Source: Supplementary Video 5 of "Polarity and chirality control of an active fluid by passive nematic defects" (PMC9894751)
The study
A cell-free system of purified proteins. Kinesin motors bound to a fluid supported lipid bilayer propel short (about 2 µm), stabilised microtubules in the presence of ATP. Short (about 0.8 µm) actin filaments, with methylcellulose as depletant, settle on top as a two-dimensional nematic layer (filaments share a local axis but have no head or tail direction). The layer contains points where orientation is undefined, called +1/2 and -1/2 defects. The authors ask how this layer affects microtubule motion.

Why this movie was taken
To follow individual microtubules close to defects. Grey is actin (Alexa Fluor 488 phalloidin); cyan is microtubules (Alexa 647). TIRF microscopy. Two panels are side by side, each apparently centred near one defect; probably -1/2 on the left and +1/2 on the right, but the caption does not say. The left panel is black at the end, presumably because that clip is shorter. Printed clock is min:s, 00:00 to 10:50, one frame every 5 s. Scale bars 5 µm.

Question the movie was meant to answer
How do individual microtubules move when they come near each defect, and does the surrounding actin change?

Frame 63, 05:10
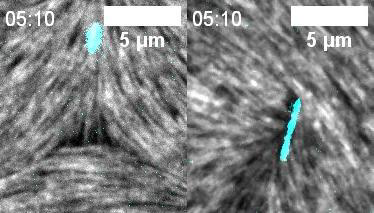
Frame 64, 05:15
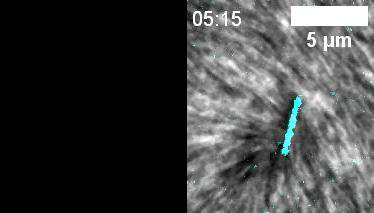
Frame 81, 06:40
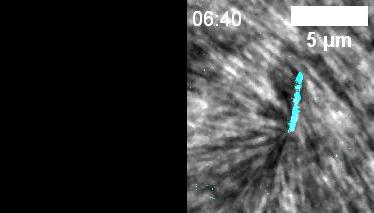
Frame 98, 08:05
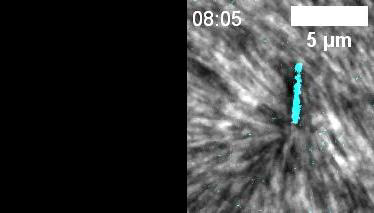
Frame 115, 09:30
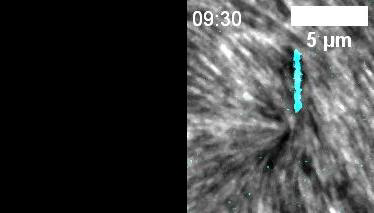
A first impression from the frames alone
Whole microtubule slides about 1 µm backward and recovers within 10 s. Seen (notes; the sheets show the start and the recovery): tip and rear retreat together between 07:25 and 07:35, then regain most of the loss in about 5 s, while the surrounding actin does not shift with them. At 07:40 an actin-poor space still lies ahead of and beside the tip. Established: kinesin steps in one direction, so stepping does not explain the retreat. Inference: elastic recoil of bent actin pulling slipping lipid-anchored motors, or collective motor release followed by sliding along the cleared channel. That the channel stays open ahead of the tip fits poorly with actin closing in behind it to push, but does not exclude recoil from the sides.

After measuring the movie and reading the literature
Stalled microtubule slips back once, then recovers
In one event, seen in one microtubule, a rod driven by motors on a fluid membrane and nearly stalled in an actin layer slid about 1.1 micrometres backward without changing length and regained three quarters of that in the next frame; the cause was not tested, but it can be explained by motors being dragged through the membrane without any reverse stepping.

What could not be tested comes first. There is one event in one rod. No movie labels the motors, samples faster than 5 s or measures force, and I did not track the actin-free movie. The retreat is seen; its cause is inferred.

The movement is real. Tip and rear retreat together between frames 90 and 92 by 1.13 µm and regain 0.84 µm in the next frame, while length stays near 3.9 µm. So recovery is about three quarters in 5 s. Actin shows no matching shift, its sequence is in order, and no second rod is visible. The retreat is about six times the spread of the other two-frame movements, although small reversals are common: a third of steps are negative.

It did not repeat, but the search was weak. The one candidate among 38 tracks of Video 2 was two microtubules touching, a left-panel candidate was a segmentation failure, and Video 7 gave two tracks.

The first reader is right that the channel ahead stayed open: actin just ahead of the tip fell from 1.59 of the mean at frame 90 to about 0.7 at frame 92. The rod was nearly stalled, at about 9 nm/s, against about 100 nm/s typical. With anchors in a bilayer of diffusion coefficient 3.4 µm²/s, I infer that a hundred bound motors would resist backward dragging with only about 0.1 pN. Slip under load is therefore my first choice, at about even odds. Against it, equally bright actin rims and the longer stall at frames 10-29 brought no such retreat, and the wall did not follow the tip, which weakens head-on elastic recoil. Partial motor release with thermal sliding remains a close rival. Ordinary jitter looks too small.

The clock carries doubt. Fig. 3c shows this same microtubule crossing in about 60 s, while the movie prints nearly 11 minutes. Methods state 5 s per frame, and actin decorrelates as in other 5 s movies, which favours the movie clock; the rods' slowness counts the other way.

The paper does not report the retreat in what I read. Its speed is unsigned, its stills skip the event, and Supplementary Fig. 4 shows actin recovery only. That fluid-anchored motors yield under load is established; the nearest paper I opened is on membrane-bound myosin-I. What is left as new is one filmed slip and recovery of a kinesin-driven rod in an actin nematic.

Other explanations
1. Loss of most motor contacts, then thermal sliding in the cleared channel, then re-binding (about 37%). For: open channel, axial motion only, one rare event, no dependence on a compressed wall. A free 4 µm rod in methylcellulose could diffuse about 1 µm in 10 s (inference, viscosity unknown). Against: 1,800 motors/µm2 makes release of a 3.9 µm rod unlikely. Cannot be separated from the best explanation with this movie.
2. Tail of ordinary jitter (about 10%). For: negative steps are common and anticorrelated. Against: about 6 SD, no other comparable drawdown; ordinary axial diffusion is about 0.0004-0.001 µm2/s, or 0.09-0.14 µm rms in 10 s.
3. Drift, splice, segmentation or second rod (about 2%). Against: checks.
4. Pull by an unseen object or local flow (about 1%). No evidence for it; surrounding actin does not shift.
Clock: Fig. 3c labels this same passage 0-60 s (left clip 0-90 s), while the movie prints 10:50. Methods give 5 s per frame, and actin decorrelates per frame as fast in Video 5 as in Videos 2 and 7, which favours 5 s; conditions may differ. The movie's right-hand rod at 15 nm/s overall (0.076 µm per 5 s) and left at 33 nm/s are slower than the paper's mean, which counts the other way. If the figure were right, recovery would exceed 1 µm/s, too fast for kinesin walking, and rival 1 or recoil would be favoured.

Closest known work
Nearest: PMC4860596 (opened, passages): membrane-bound Myo1c on fluid bilayers under optical-trap load; single-motor force relaxes in about 1 ms, and ensembles develop up to about 1 pN but, at one concentration, cannot sustain it for more than about 5 s. Same: fluid-anchored motors yield under load. Differs: myosin-I and actin, trap load, no actin nematic, no microtubule retreat.
PMC9894751 (source, opened): same event filmed, not reported; states that motors sit on a diffusive substrate and that actin deforms and recovers.
PMC6610617 (opened, passages): kinesin-1 gliding on bilayers; cites Grover et al. for slower gliding by slippage. Differs: no reversals in the passages read.
PMC5992172 (opened, passages): diffusive tail anchorage of kinesin-14 lowers velocity and force to sub-piconewton. Differs: anchored on a microtubule, not lipid.
PMC9719553 (opening of abstract only, not opened): pinned tips lead to strong bending and breaking on surface-adhered kinesin.
Grover et al. was not found by the search and not opened.
Left as new: one discrete micrometre-scale backward slip and fast recovery of a single kinesin-driven rod inside an actin nematic.

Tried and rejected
- Repeat in Video 2: the automatic event (-1.03, +0.90 µm) is a passing microtubule touching a stuck one; blob length jumps from 6.16 to 7.45 µm while the far end stays put.
- Repeat in the left panel: the -0.95 µm step at frame 58 is a partial segmentation, area 108 px against about 330.
- Void area as a trigger: 1.8 µm2 at frame 92 but 1.74-1.76 at frames 85-86 without such a retreat.
- Bright actin rim as a trigger: also at frames 79-80, 87 and 88 without such a retreat.
- A roughly 0.5 s frame interval from Fig. 3c: not supported by actin decorrelation.
- Smaller retreats at frames 82 and 88 (-0.30 µm): within jitter, not counted.
- Not run: tracking of Video 4 (no actin); comparison with other long rods stalled at +1/2 cores.

